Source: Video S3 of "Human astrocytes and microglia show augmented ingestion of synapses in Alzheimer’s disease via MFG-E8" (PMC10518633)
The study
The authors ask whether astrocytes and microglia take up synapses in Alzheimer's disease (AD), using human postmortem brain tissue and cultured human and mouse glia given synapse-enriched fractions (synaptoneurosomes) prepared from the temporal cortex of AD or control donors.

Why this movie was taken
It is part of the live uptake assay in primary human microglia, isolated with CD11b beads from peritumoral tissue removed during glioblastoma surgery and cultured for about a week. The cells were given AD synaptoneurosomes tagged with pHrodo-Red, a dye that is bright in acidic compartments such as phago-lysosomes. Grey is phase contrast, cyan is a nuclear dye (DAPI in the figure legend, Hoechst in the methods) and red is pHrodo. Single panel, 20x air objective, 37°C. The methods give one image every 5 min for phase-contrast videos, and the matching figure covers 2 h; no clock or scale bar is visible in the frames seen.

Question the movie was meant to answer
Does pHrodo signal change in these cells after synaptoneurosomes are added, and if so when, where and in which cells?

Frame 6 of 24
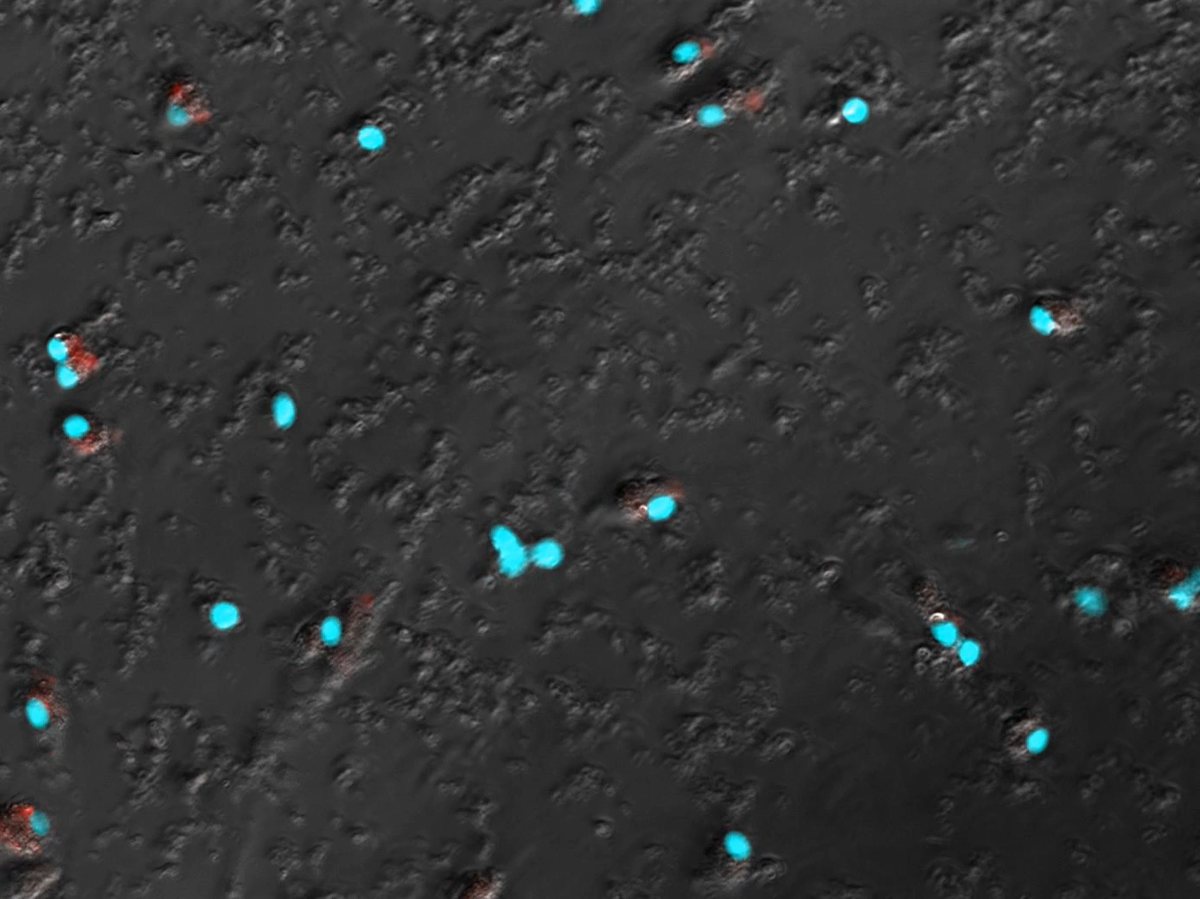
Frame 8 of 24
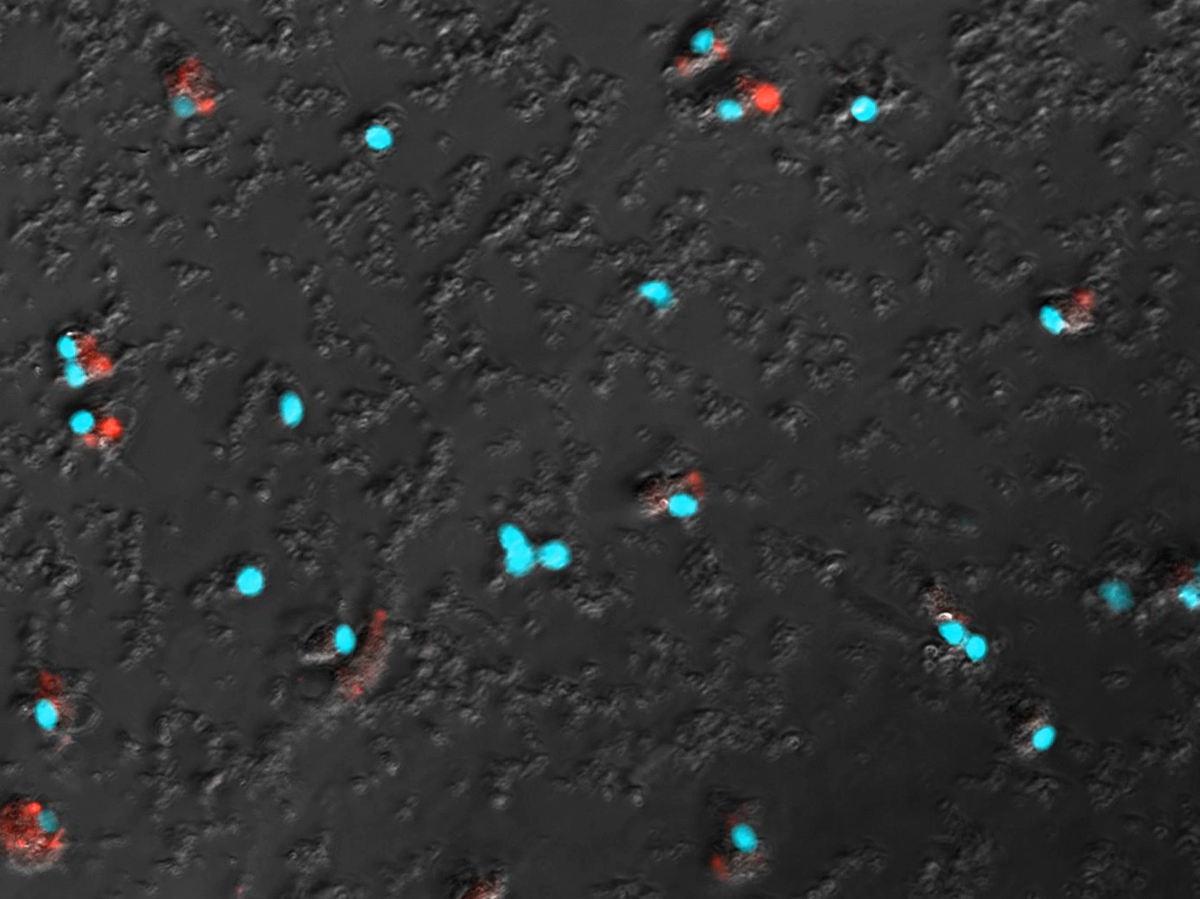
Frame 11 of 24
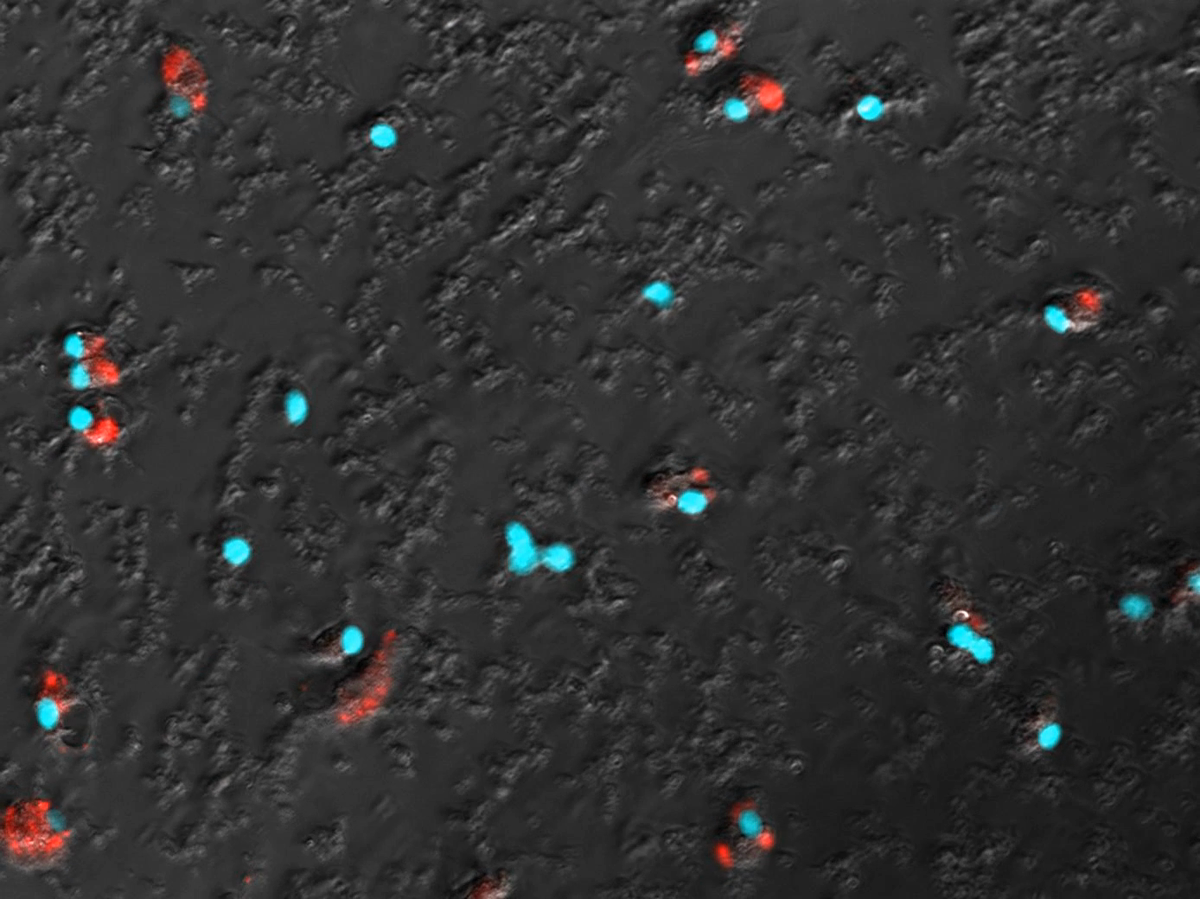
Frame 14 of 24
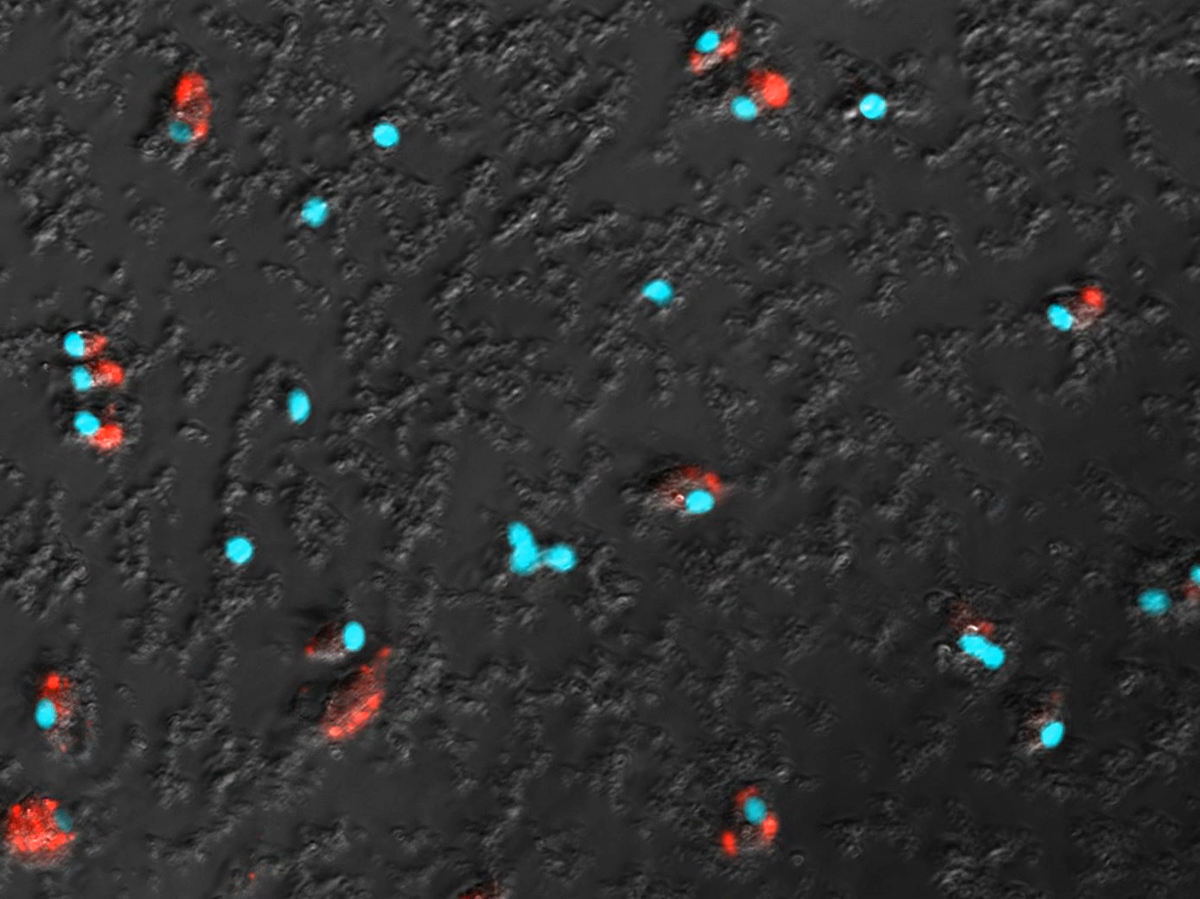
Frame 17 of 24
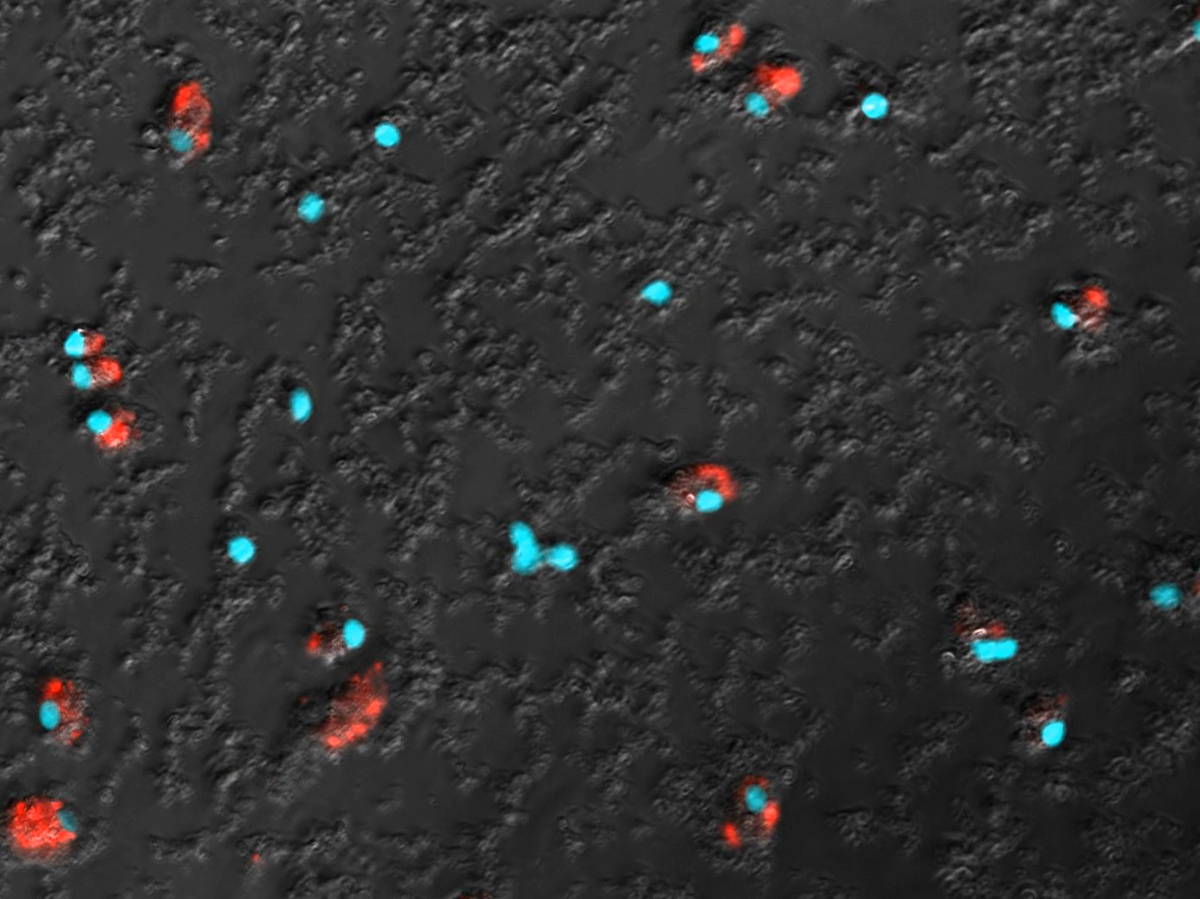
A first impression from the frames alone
A body with no visible nucleus loads heavily with acidified synaptic cargo and keeps it. The frames show pHrodo first as a spot at one tip of a curved spindle body (frame 5), then along its length. By frame 12 the opposite end is brighter, and by frames 20-24 the body is broad, compact and bright. It visibly separates from the nucleated neighbour, whose own signal stays small and sits at its far tip. No labelled nucleus is seen in the body in any frame, although nearby nuclei label well. pHrodo needs acidic compartments, so the body probably keeps sealed membranes and working proton pumps. Inference: it could be a microglial fragment without a nucleus that is still phagocytic, a living cell whose nucleus excludes or hides the dye, or a lobe still joined to its neighbour by a thin bridge. A cytoplast that still takes up synaptic material would be unexpected. An unlabelled nucleus would mean that counting phagocytes by nuclear dye misses strong responders.

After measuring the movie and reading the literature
"Nucleus-free" phagocyte probably has an unstained nucleus
In one of 14 loaded cells in this movie no dyed nucleus is seen, but a nucleus-like disc in the grey image suggests an ordinary long, flat cell whose nucleus did not take up (or display) the dye; this could not be proved.

The deciding test, a DNA or membrane stain or the raw nuclear channel, cannot be run on this composite movie. What follows is one cell of 14 loaded cells.

The first reader saw a body with no labelled nucleus fill with pHrodo and stay bright. That is in the pixels. The red area grows from 40 px (frame 6) to 1742 (frame 12) and 3266 px (frame 24), and no cyan object appears in it. It separates from its labelled neighbour to a 38 px gap. The other 13 loaded cells in frame 24 each have a labelled nucleus.

"No dye" does not lead safely to "no nucleus". With the grey image stretched, a rimmed disc sits against the red mass from frame 1, before uptake, and is recognisable to about frame 16. It is as large as or larger than the labelled nuclei. Automatic tracking beats random locations in all 20 frames tested, and its distance from the labelled nucleus grows from about 55 to 79 px. It is less granular than the red body in all 9 frames tested, though only modestly in frame 13, and empty background is just as smooth. The cell also has a long process in frame 1, along which acidified puncta later move inward. The simplest reading is a whole flat spindle cell with an eccentric nucleus, first overlapped by a smaller labelled cell. That is inference from shape. The disc has no measurable cyan, and a vacuole remains possible, since one occurs transiently in another cell.

In Video S4 none of 36-48 red bodies per sampled frame lacks a nearby nucleus. One spindle cell there, with the same tail and puncta, has a large nucleus. This favours a nucleated cell type, but cuts both ways: that nucleus is visible, and its measured mean (137-140) is slightly above the population median. So the comparison does not explain why this one is invisible. Poor entry, export or clipping are untested.

The paper prints this body in Fig. 5B without comment; Figs 6, S4 and S5 add nothing on it. Uneven live Hoechst labelling is established (PMC5113006), and neutrophils without nuclei can phagocytose (PMC13105093), so neither reading would be a new principle. The residue is small: one strong phagocyte in this field would be missed by a nuclear-dye count. The movie comes from another microscope than the automated assay, so it does not show an error in the published index.

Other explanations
1. Nucleus-free fragment that still phagocytoses: about 6%. For: no dye in 24 of 24 frames. Against: nucleus-like disc, whole-cell shape with a process before uptake, no second case (0 of 13 other loaded cells here; none in S4 samples).
2. The disc is a vacuole, and a nucleus is hidden under the red mass or unlabelled elsewhere: about 10%. For: a clear vacuole occurs in another cell (left edge, frame 10); the disc has no dye and a larger outer rim than most nuclei. Against: the disc is there from frame 1 to about 16, before and during uptake, with a ring-like inner mark in frames 13-15.
3. A lobe of the labelled neighbour: about 3%. For: overlap in frames 1-5. Against: the gap opens to 38 px with no bridge seen; the neighbour keeps its own granules and red spot. A bridge below resolution is not excluded.
4. Extracellular red aggregate, bleed-through or splice: under 1%. Red is punctate, grows smoothly and is absent from surrounding debris; drift (about 76 px in x, mostly before frame 9) is smooth.

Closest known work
Nearest opened: PMC5113006. Live Hoechst 33342 enters passively and is exported by ABC transporters, so some living cells in a population stain weakly. Same: a live cell poorly labelled by a live nuclear dye. Different: A549 cells, flow cytometry; efflux is not tested here.
PMC13105093 (opened; 2026 preprint): neutrophil cytoplasts phagocytose bacteria about as well as nucleated neutrophils. Same: phagocytosis without a nucleus is possible. Different: neutrophils after DNA release, no microglia or synapses.
PMC10518633 (source, opened): prints this cell in Fig. 5B without discussing it.
Not opened: PMC12341899 (movement of enucleated cells), PMC12274743 (pHrodo-synaptosome protocol, mouse microglia), PMC11468280 (Hoechst live counting).
Left as new: only that 1 of 14 loaded cells in this field has no visible nuclear dye. Searches 21-23 and 28-30 found no report of nucleus-free microglia taking up synapses.

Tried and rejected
Dye in the disc: none in frames 1-9. Nucleus inside the red mass: none visible, but the measure is blind under strong red. Other unlabelled bodies: the same test flagged regions near (1100,305), (733,833), (765,90), (700,473) and (315,640), each by eye part of a cell with its own labelled nucleus; the bottom-edge cell is cut by the frame and undecidable. First texture comparison: in frames 2-3 its comparison spot was as smooth as or smoother than the disc (1.6, 1.95 against 4.9, 2.3), probably off the cell, so it was redone on red-body pixels. Better phagocytes having dimmer nuclei: S4 Spearman -0.34 to -0.48 (n=56-59 nuclei per frame, one field), but dead bright nuclei, saturation and red overlay could each produce it; no claim.

